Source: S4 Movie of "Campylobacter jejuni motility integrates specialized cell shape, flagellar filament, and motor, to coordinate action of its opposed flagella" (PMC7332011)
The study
The authors fluorescently label the flagella of the bacterium Campylobacter jejuni, which has one flagellum at each pole, and use high-speed video to study how it swims with two opposed flagella.

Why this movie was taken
It compares cells with different numbers and arrangements of flagella. Three panels, labelled left to right: WT (flaA S397C, labelable flagellin, two flagella), "DfliI unwrapped" and "DfliI wrapped". DfliI means ΔfliI: most of these mutant cells have no flagella, and the few that do tend to have only one. "Wrapped" means the filament is coiled around the cell body; "unwrapped" means it projects away from it. Filaments carry a DyLight maleimide dye (488, presumably the green) and cell bodies the membrane dye FM 4-64 (presumably the red). The medium is probably MH broth with 0.5% methylcellulose, which is viscous; the caption does not state it. Epifluorescence, 400 frames/s (2.5 ms per frame), 0.55 s in total. Whole field 23.4 × 19.6 µm, so each panel is about 7.8 µm wide.

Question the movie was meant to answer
How do singly-flagellated cells, with the filament unwrapped or wrapped, swim compared with doubly-flagellated cells?

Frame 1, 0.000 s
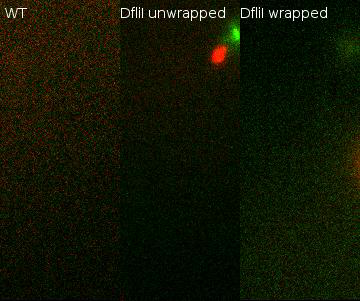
Campylobacter jejuni is a small helical bacterium that normally carries one flagellum at each pole, each a helical flagellin filament turned by an ion-driven rotary motor in the envelope. Two filaments pushing outward from opposite poles should oppose each other. In other work on this and other polar swimmers, a filament can fold back and coil around the body, so that in C. jejuni the leading, wrapped filament and the trailing, free one can thrust the same way. FliI is the ATPase of the flagellar export apparatus. Without it few filaments are built, so the rare one-flagellum mutants allow each configuration to be tested alone against the two-flagella cell, probably in viscous medium that loads the motors heavily.

At the start, only the unwrapped mutant is clearly in view. Its membrane-dyed body is compact, and dye-labelled flagellin lies beyond one end, with none visible at the other, as expected for a single projecting filament. One frame cannot show whether that filament pushes or pulls. The wild-type cell has not yet entered the field. In the wrapped panel there are only faint, diffuse flagellin and membrane signals, probably from out-of-focus or arriving cells, so wrapping cannot yet be judged.

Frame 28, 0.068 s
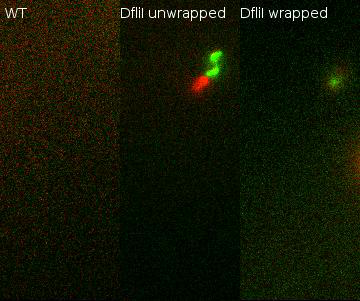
The unwrapped mutant is a pusher: its body leads and the single filament trails, answering the question left open at the start. The body advances about 2.3 µm in 0.068 s, roughly 33 µm/s, so one unopposed motor suffices for propulsion. The trailing flagellin changes between bent and zigzag outlines within 10–12 ms, the changing projection of a rotating helix, which implies turning at tens of hertz or more. The body probably counter-rotates to balance the torque, and its changing tilt is consistent with this.

In the wrapped panel, one cell swims into focus, while the other diffuse signal stays put at the edge and is probably an out-of-focus cell. The swimmer moves at a roughly similar speed, though blur makes this uncertain. Its flagellin brightens, dims and switches between the leading and trailing sides of the weak membrane signal about every 8–9 ms, without projecting clear of it. A filament coil turning around the body would do this, but a tilting cell might too, so wrapping is not yet resolved. The wild-type cell is still absent.

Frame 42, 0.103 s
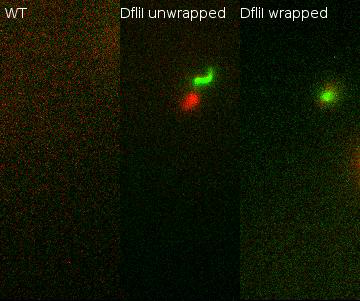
The unwrapped mutant is still being pushed steadily by its trailing filament: the body covers about 1.2 µm in 35 ms, near 35 µm/s, with no pause or reversal. Its flagellin runs from a two-segment zigzag through a bent outline and back in about 22 ms, so the helix rotates near 45 Hz. The dark gap beside the body is probably a stretch of helix swinging out of focus, since it opens, closes and reopens.

The wrapped cell is sharpening and advances at about 30–35 µm/s, so the two configurations are still not clearly different in speed. Its flagellin keeps alternating between the leading and trailing sides of the membrane signal. This fits a filament coil turning around the body, but a tilted, wobbling cell could look similar.

The wild-type panel shows only a faint haze at its edge, possibly a cell approaching.

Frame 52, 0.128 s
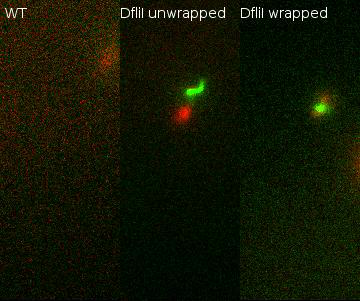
The unwrapped mutant screws itself forward: its motor sends helical waves from the body toward the filament's free tip, and pushing fluid backward drives the body ahead. A bright flagellin segment near the body shifts outward relative to it and fades at the tip as a new one forms behind the body. The filament regains its starting outline after about 25 ms, so helix rotation is near 40 Hz, and the shift is ordered from frame to frame, so no turn is being missed. The body advances about 1 µm, near 39 µm/s, while the waves drift back only modestly through the medium, indicating little slip.

The wrapped cell keeps its flagellin within the body's length, with no projecting tail. The signal still switches between leading and trailing sides and dims briefly, which favours a coil turning around the body, though blur leaves this unproven. Its speed, about 33–37 µm/s, is similar.

In the wild-type panel, the membrane signal of an out-of-focus cell is emerging at the edge; its flagella are unresolved.

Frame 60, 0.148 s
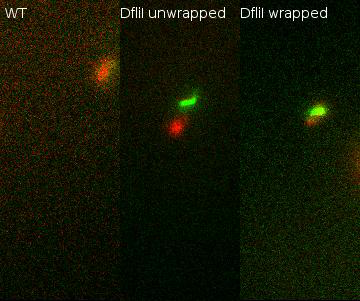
The wrapped cell now shows direct signs of propulsion by a coil. Within the body's length, its flagellin shifts from the leading to the trailing side over about 5 ms, then reappears at the front, repeating every 8–9 ms. A helical wave running backward along the body would do this, driving the cell forward. That strengthens the wrapped reading and argues against simple tilting, although the coil itself is unresolved. Its rate, near 115–120 Hz, is more than twice that of the projecting filament, and has been steady since the cell came into view.

The unwrapped mutant repeats its tip-directed wave in about 20 ms, near 50 Hz, and advances at roughly 40–50 µm/s, perhaps slightly faster than the wrapped cell, though wobble blurs the comparison.

The wild-type cell is coming into focus, moving about 1 µm in 20 ms. This hints at faster swimming, but blur and edge clipping affect the estimate. Faint flagellin haze trails its membrane signal, possibly the rear filament; a leading, wrapped one is not yet visible.

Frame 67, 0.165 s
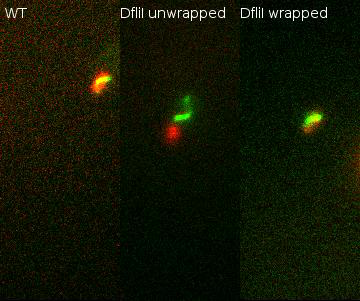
The wild-type cell now appears to carry flagellin along its body as well as behind it, as expected if its leading filament is wrapped while the other trails. As the cell comes into focus, an oblique flagellin band brightens across the membrane signal, and the body advances beneath it, so the band slips toward the rear. Faint haze behind is probably the trailing filament, still out of focus. This would let both motors thrust the same way, although the band's pole of origin is not resolved. The cell covers about 0.7 µm in 17 ms, near 40 µm/s.

The wrapped mutant briefly shows two flagellin spots at opposite ends of its body, as neighbouring turns of a coil would, and the front-to-rear shift again recurs in 8–9 ms. It advances at about 30–35 µm/s.

The unwrapped mutant forms a new wave beside its body while the older one fades at the tip. It averages only about 25 µm/s here, barely advancing at first, so its earlier apparent speed advantage was probably wobble.

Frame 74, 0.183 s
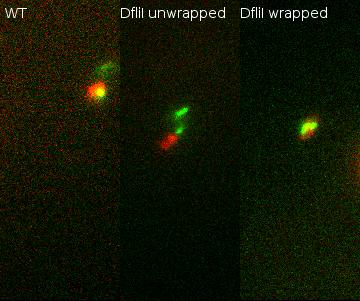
The wild-type cell is now showing both flagella at work. Its trailing filament comes into focus as an oblique flagellin band behind the body, confirming that the earlier haze was a rear flagellum, while separate flagellin stays over the membrane signal. That body-associated band swings from one oblique orientation to the opposite in about 10 ms, then shrinks to a spot on one flank, as expected when a coil passes from one face of the cell to the other. The body also foreshortens, so wobble contributes and the coil's rate cannot yet be read. The cell advances about 0.6 µm in 17 ms, near 37 µm/s.

The wrapped mutant repeats its sequence again in about 9 ms: both ends, leading end, then back along the body. It averages roughly 28 µm/s, against about 33 µm/s for the unwrapped cell, whose helical wave again travels tipward as a new segment emerges at the body. Given the blur, a second filament confers no clear speed advantage here.

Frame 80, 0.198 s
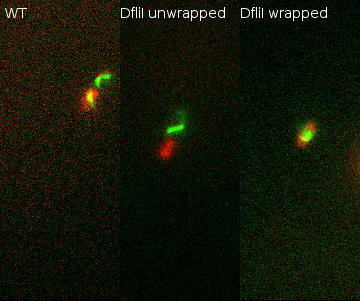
The wild-type cell now shows its two flagella driving fluid the same way. A fresh stretch of trailing filament emerges at the rear of the body and lengthens outward into a hooked arc over about 8 ms, as the older, distal haze fades. Almost together, the flagellin on the body's rear flank disappears, and a new band appears over the leading half, then extends rearward. Backward-running waves on both filaments would give additive thrust, the expected benefit of wrapping the leading flagellum. The near-coincidence need not mean that the motors are synchronized, since the whole cell also turns and comes into focus.

The wild-type cell covers about 0.7 µm in 15 ms, near 45 µm/s, against roughly 36 µm/s for the unwrapped mutant and 29 µm/s for the wrapped one. This hints at a two-flagella advantage, but wobble could explain much of it.

The wrapped coil repeats its sequence after 10 ms. The unwrapped body foreshortens and then elongates at a new angle, consistent with counter-rotation against its filament.

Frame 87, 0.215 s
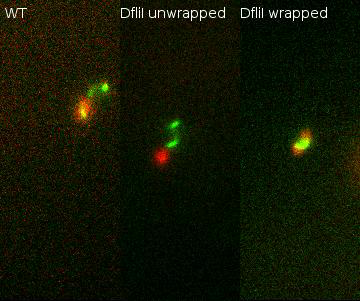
The wild-type cell repeats a wave of flagellin passing rearward along its body, strengthening the case for a wrapped leading filament. The body-associated band shrinks toward the rear flank, is almost gone by 0.205 s, and re-forms along the body by 0.215 s. Successive bands cross mid-body about 20 ms apart, near 50 Hz, less than half the rate of the wrapped mutant's coil, although defocus and body wobble contribute. The trailing filament changes from a hooked arc to two spots, then to one distal spot as faint flagellin re-emerges near the body, so both filaments keep turning. The cell advances about 0.8 µm, near 47 µm/s.

Each mutant covers about 0.6 µm, near 34 µm/s, so the wild type leads for a second interval, consistent with added thrust from two motors. The wrapped mutant's flagellin alternates between opposite oblique bands within 5 ms, as front and back faces of a coil would. The unwrapped mutant forms a new helical segment beside its body, while the older one moves only slightly backward through the medium, again indicating little slip.

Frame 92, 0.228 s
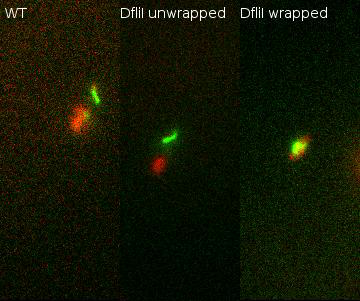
The wild-type cell is screwing itself past both of its flagella. The flagellin band over its membrane signal stays almost fixed in the medium while the body advances about 0.6 µm, so the band passes from mid-body to the rear flank and nearly vanishes by 0.228 s. Its previous near-disappearance was at 0.205 s, about one 20 ms turn earlier. Meanwhile, the trailing filament's distal spot fades and an oblique segment sharpens nearer the body. Both filaments therefore still show waves passing rearward relative to the cell, as expected for additive thrust.

The unwrapped mutant's distal segment fades too, while its proximal one moves away from the body as the body advances, drifting back only about 0.1 µm through the medium, so slip stays modest.

The wrapped mutant's band again switches orientation and returns in about 10 ms. Speeds are near 50 (wild type), 45 (unwrapped) and 30 µm/s (wrapped). The unwrapped body also tilts, so the wild type's lead over it is not secure.

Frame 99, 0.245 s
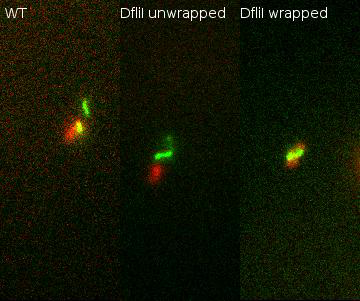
The wild-type cell goes through another full cycle with both flagella, again sending waves rearward along each. Its body carries almost no visible flagellin until 0.233 s. A band then brightens over the membrane signal by 0.240 s and stays nearly fixed in the medium while the body slides ahead, leaving it on the rear flank. Meanwhile, the trailing filament's older segment shrinks and fades, and a new one sharpens nearer the body. Both patterns recur in about 20 ms, near 50 Hz. Their repeated near-coincidence could reflect similar motor loads or whole-cell rotation, so synchronization is not established.

The unwrapped mutant forms a new helical segment from a spot beside its body, while the older one fades almost in place, so backward drift is again small. The wrapped coil's opposite orientations again recur after 10 ms.

Speeds are near 50 µm/s for wild type and 33–34 µm/s for each mutant, strengthening the case for added thrust from two flagella, though this is one cell of each type.

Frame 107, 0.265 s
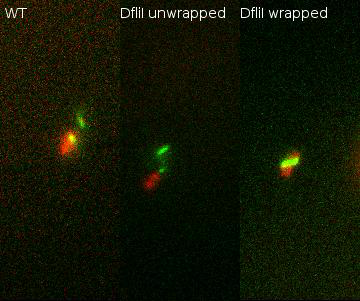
The wild-type cell keeps both filaments turning through another cycle. Its body-associated flagellin shrinks on the rear flank and is almost gone by 0.253 s, then brightens mid-body and lies toward the rear again by 0.265 s as the body slides ahead. The trailing segment fades to a distal spot while a new one appears nearer the body. Both patterns repeat in about 20 ms, near 50 Hz.

The wrapped mutant completes two cycles in that time, its oblique band returning at 0.255 and 0.265 s, near 100 Hz. Body rotation may explain the difference. The wild-type body has rocked at about 78 Hz since coming into focus, the wrapped mutant's at only about 44 Hz; in Helicobacter suis with one wrapped and one extended bundle, such rocking tracks body rotation (PMC6158295). Two motors probably spin the wild-type body faster, leaving less of each motor's turning to appear as filament rotation in the medium. Adding body and filament rates gives roughly 130 and 145 Hz, so the motors need not differ much.

The unwrapped mutant's segment drifts back about 0.1 µm while its body advances 0.6 µm and a new segment starts beside it, so slip stays modest.

Speeds are near 45 (wild type), 30 (unwrapped) and 33 µm/s (wrapped), so the two-flagella lead persists.

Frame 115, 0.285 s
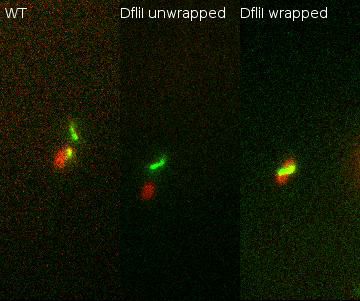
The wild-type cell completes another cycle and gains further ground, still with waves running rearward on both filaments. Its body-associated flagellin almost vanishes at 0.268 s, re-forms on the leading half, and crosses to the opposite rear flank by 0.285 s as the body slides past. The disappearance probably marks the coil's out-of-focus face. The trailing segment shrinks to a distal spot while a new one sharpens nearer the body, again in about 20 ms.

The wrapped mutant's oblique band returns at 0.275 and 0.285 s. Wild type advances about 0.9–1.0 µm per apparent turn and the unwrapped mutant about the same, but its filament now needs about 31 ms per turn against 20 ms. The wild type therefore leads because its filaments turn faster, not because each turn gains more. The wrapped mutant gains only 0.3 µm per turn; probably a coil lying close to the body moves less fluid than a projecting helix, so its faster rotation does not bring faster swimming.

The unwrapped mutant's distal segment fades as its proximal one lengthens and separates from the body, drifting back about 0.2 µm. A patch of flagellin from another cell also enters at the edge of the wrapped panel from 0.280 s, with no body visible yet.

Speeds are near 50 (wild type), 35 (unwrapped) and 27 µm/s (wrapped), consistent with added, though not fully doubled, propulsion.

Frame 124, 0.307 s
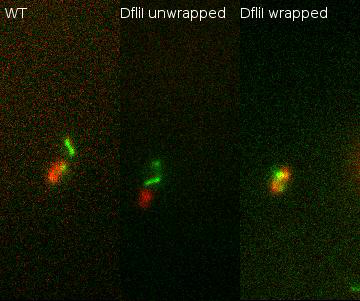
The wild-type cell corkscrews forward with little slip through another full cycle. Its trailing segment stays almost fixed in the medium while shrinking to a distal spot by 0.295 s, then a new one appears nearer the body, about 1 µm ahead of the old. The cell gains about that distance per 20 ms turn. Flagellin on the body also re-forms toward the leading half and mid-body at 0.293–0.295 s, then returns to the rear flank by 0.305 s.

The lone projecting filament of the unwrapped mutant turns more slowly, near 32 Hz, so the body advances only about 0.5 µm before the interval ends, well short of a full turn. It too slips only modestly: a new segment lengthens about 1.2 µm behind the old and edges back by less than 0.2 µm. Probably one motor must overcome all the body's drag and is slowed, whereas two share it. The body tilts and foreshortens, so counter-rotation distorts this estimate.

The wrapped coil's band returns at 0.295 and 0.305 s, still near 100 Hz. Speeds are about 50 (wild type), 24 (unwrapped) and 33 µm/s (wrapped); the order of the mutants fluctuates, but the wild type's lead does not.

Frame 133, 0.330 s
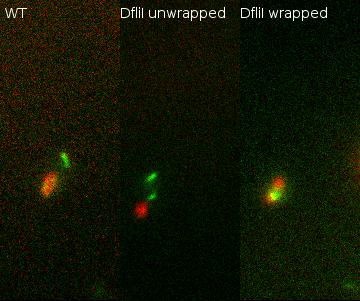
The wild-type cell completes one more turn of both flagella and again advances by about one helical wave. Its body-associated flagellin dims on the rear flank, reappears toward the leading half by 0.315 s, then stays almost fixed in the medium while the body slides past, returning to the rear flank by 0.325 s and nearly vanishing by 0.330 s. The trailing filament's old segment shrinks to a distal spot, and a new one forms about 0.9 µm ahead of it. The body gains a similar distance, so slip remains small.

The unwrapped mutant's segment drifts back 0.1–0.2 µm as its body advances 0.8 µm and a new segment emerges beside it. A full turn takes about 30 ms and gains 0.9–1.0 µm, much as in wild type, so the lone filament probably loses no more than about a sixth of each turn to slip; its slower turning accounts for the lower speed.

The wrapped mutant's coil recurs at 0.310, 0.320 and 0.330 s, still near 100 Hz. Speeds are about 42 (wild type), 34 (unwrapped) and 36 µm/s (wrapped): the wild type's lead narrows but persists.

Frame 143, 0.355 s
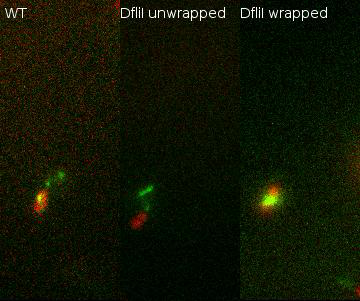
The wild-type cell stays fastest, again turning its body-wrapped and trailing filaments through nearly one shared cycle. At 0.338 s a flagellin band crosses mid-body while the trailing filament shows only a distal spot and a faint link to the body. The band then slides to the rear flank as a fresh trailing segment forms, and by 0.355 s both return to nearly the same configuration. That 17–20 ms repeat implies 50–55 Hz, with roughly 0.9 µm gained per turn. Since about 0.22 s the phase offset between the two patterns has stayed near a third of a turn, within about a tenth, so the filaments turn at closely matched rates, though this does not prove coupling.

The unwrapped mutant's proximal segment lengthens, detaches from the body and drifts back 0.1–0.2 µm while the body advances 0.7 µm, so slip remains modest. Its changing body tilt is again consistent with counter-rotation.

The wrapped mutant's flagellin is toward the leading end at 0.330 and 0.343 s, shifting rearward after each. Its rate has eased to about 90–95 Hz as the cell slows. Speeds are near 52 (wild type), 28 (unwrapped) and 29 µm/s (wrapped).

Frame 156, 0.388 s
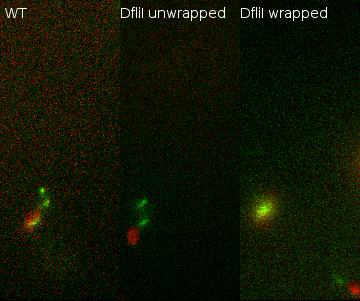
The wild-type cell keeps both flagella turning through another shared cycle. Its body-associated flagellin passes from a spot at 0.355 s to one flank at 0.360 s and an oblique band along the body at 0.370 s, then repeats from 0.378 s. The trailing filament meanwhile changes from an oblique segment to spots at similar timing. This is about 20 ms, near 50 Hz, with 0.9 µm gained per turn.

The unwrapped mutant repeats its helical pattern after about 28 ms, near 36 Hz. Its segment drifts back only 0.1–0.2 µm as the body advances 0.8 µm.

The wrapped mutant's coil still turns regularly. Its flagellin dims at 0.360, 0.373 and 0.383 s and brightens and moves rearward between, an 11–12 ms rhythm near 90 Hz. That is slower than the 115–120 Hz of its first appearance, and swimming has slowed in step, leaving about 0.3 µm gained per turn; the cause of the slowing is not shown.

A cell body follows the stray flagellin into the wrapped panel, so that cell has flagellin ahead of its leading pole, possibly an unwrapped filament pulling, though the edge clips it. Speeds are near 41 (wild type), 33 (unwrapped) and 26 µm/s (wrapped).

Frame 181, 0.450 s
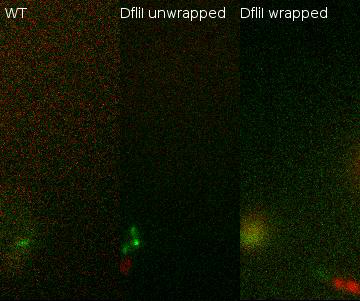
The newcomer in the wrapped panel swims with an unwrapped filament ahead of it. More of its long, two-lobed membrane signal has entered, and faint flagellin keeps its place beyond the leading pole while both advance about 1.0 µm, near 16–17 µm/s, roughly half the other mutants' speed. The filament could be pulling, but it is too dim to show turning and the rear is still clipped, so a trailing filament may be pushing an idle one. Other recordings from this study show paralysed filaments failing to wrap, so either is plausible.

The unwrapped pusher continues steadily. Its flagellin outlines recur after about 28–30 ms, near 35 Hz, with roughly 0.9 µm gained per turn. Both faces of its helix are now in focus, giving zigzag outlines.

The wild-type cell shows comparable body and trailing flagellin phases about 20 ms apart until it swims out of focus; by 0.450 s its wrapped filament cannot be followed.

The original wrapped cell also blurs. Its coil keeps an 11 ms rhythm to about 0.40 s, and perhaps a slower one after that. Average speeds are near 41 (wild type), 31 (unwrapped) and 27 µm/s (wrapped), preserving the two-flagella lead.

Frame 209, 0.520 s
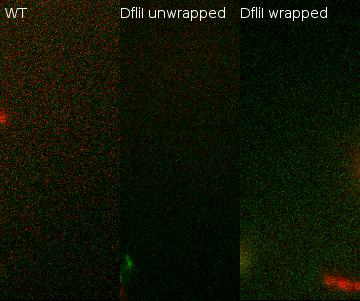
The unwrapped mutant's single flagellum keeps turning and pushing until its body leaves the field. Similar flagellin outlines recur after about 30 ms, near 33 Hz, with about 0.8 µm gained per turn at roughly 26 µm/s. The rhythm is therefore somewhat slower than the 40–50 Hz I read early on. Load or clipping at the edge could contribute, so a change in the motor itself is not established.

The original wrapped cell still advances, at about 23 µm/s, but it is too blurred and clipped to time its coil. The wild-type cell fades out of focus, ending the comparison with its two-flagella lead untested here. A second cell's membrane signal enters that panel from about 0.498 s, its flagella unseen.

The newcomer beside the wrapped cell slows to about 8 µm/s, and the flagellin ahead of it fades after 0.485 s while more of its wavy body appears. Whether that leading filament ever pulled stays open: it may have left focus, and a rear one remains possible.

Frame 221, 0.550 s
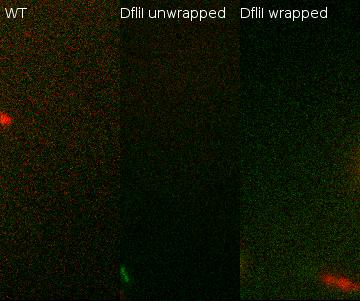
The unwrapped mutant's flagellum keeps turning to the end, still pushing a body that has almost left the field. Its distal flagellin spot fades by about 0.540 s while the stretch nearer the body brightens into an arc, then shrinks to a short oblique segment. This is the same tipward wave, but less than a clear full cycle is visible, so it cannot refine the turning rate.

The original wrapped cell fades at the edge. Its slower neighbour has almost stopped, moving only about 0.1 µm, and the second cell in the wild-type panel enters at roughly 12 µm/s. Neither shows flagellin, so their propulsion cannot be assigned.

While all three could be compared, the two-flagella cell averaged about 45 µm/s and each one-flagellum cell about 30. One filament, projecting or probably wrapped, sufficed for forward swimming. Two working together probably added thrust: the wild-type filaments turned near 50 Hz against about 35 Hz for the lone projecting one, with a similar gain per turn, though only one cell represents each case.

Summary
*Campylobacter jejuni* swims by turning helical flagellin filaments at its poles. The unwrapped ΔfliI mutant is a pusher. Its single trailing filament sends waves from the body toward the free tip, about every 20–25 ms early on and every 27–31 ms later, driving the body at about 36 µm/s until 0.165 s and 30–35 µm/s to 0.330 s. The wrapped mutant keeps its flagellin within the body's length, where bands shift from the leading to the trailing end and switch between opposite oblique orientations. This fits a rotating coil, turning near 117 Hz at first and 90–95 Hz by 0.33–0.41 s, propelling the cell at about 34 and then 25 µm/s. From 0.165 s, the wild-type cell shows flagellin over its body, and from about 0.18 s a clear trailing filament too. Waves run rearward on both at about 50 Hz, so the opposed flagella probably thrust the same way, carrying the cell at about 45 µm/s until it blurs near 0.45 s. No tracked cell visibly reverses or switches between wrapped and unwrapped.

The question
The movie answers partly. A single filament sufficed for steady forward swimming in either configuration, and the two mutants moved at similar speeds. Between 0.165 and 0.330 s, with all three cells measurable, the wild-type cell covered about 7.4 µm, the unwrapped mutant about 5.4 µm and the wrapped mutant about 5.2 µm: about 45, 32 and 32 µm/s. Frames at 0.165, 0.245 and 0.330 s show this lead, about 1.4-fold and well short of double. It suggests that the wrapped and trailing filaments add thrust. However, one cell represents each case, body sizes may differ, out-of-plane motion is unmeasured, and the wrapped filament's pole of origin was never resolved.

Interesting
1. The wild type's two filaments turn at matched rates, near 50 Hz, their phase offset staying within about a tenth of a turn from 0.22 to 0.35 s. Matched motor loads or hydrodynamic coupling could explain this; body rotation alone is less likely, because the body rocks at about 78 Hz. I am confident of the similar rates, unsure of coupling. Cells whose filaments differ in length would test it.

2. The wild type and the unwrapped mutant gain nearly the same distance per turn, about 0.9 µm. The wild type's lead comes from faster turning, about 50 against 35 Hz, rather than from less slip. Two motors may share the body's drag, so each turns faster. I am fairly sure for these two cells. Measuring turning rate against flagellar number, body length and viscosity in many cells would test the cause.

3. The wrapped mutant's coil turned about twice as fast as the wild type's filaments, yet gained only about 0.3 µm per turn. Its body rocked at about 44 Hz against 78 Hz in wild type. Two motors may spin the body faster, leaving less filament rotation relative to the medium, and a coil close to the body may move little fluid. I am fairly sure of the rates, unsure of the cause. Tracking body roll and filament together at higher frame rates would decide.

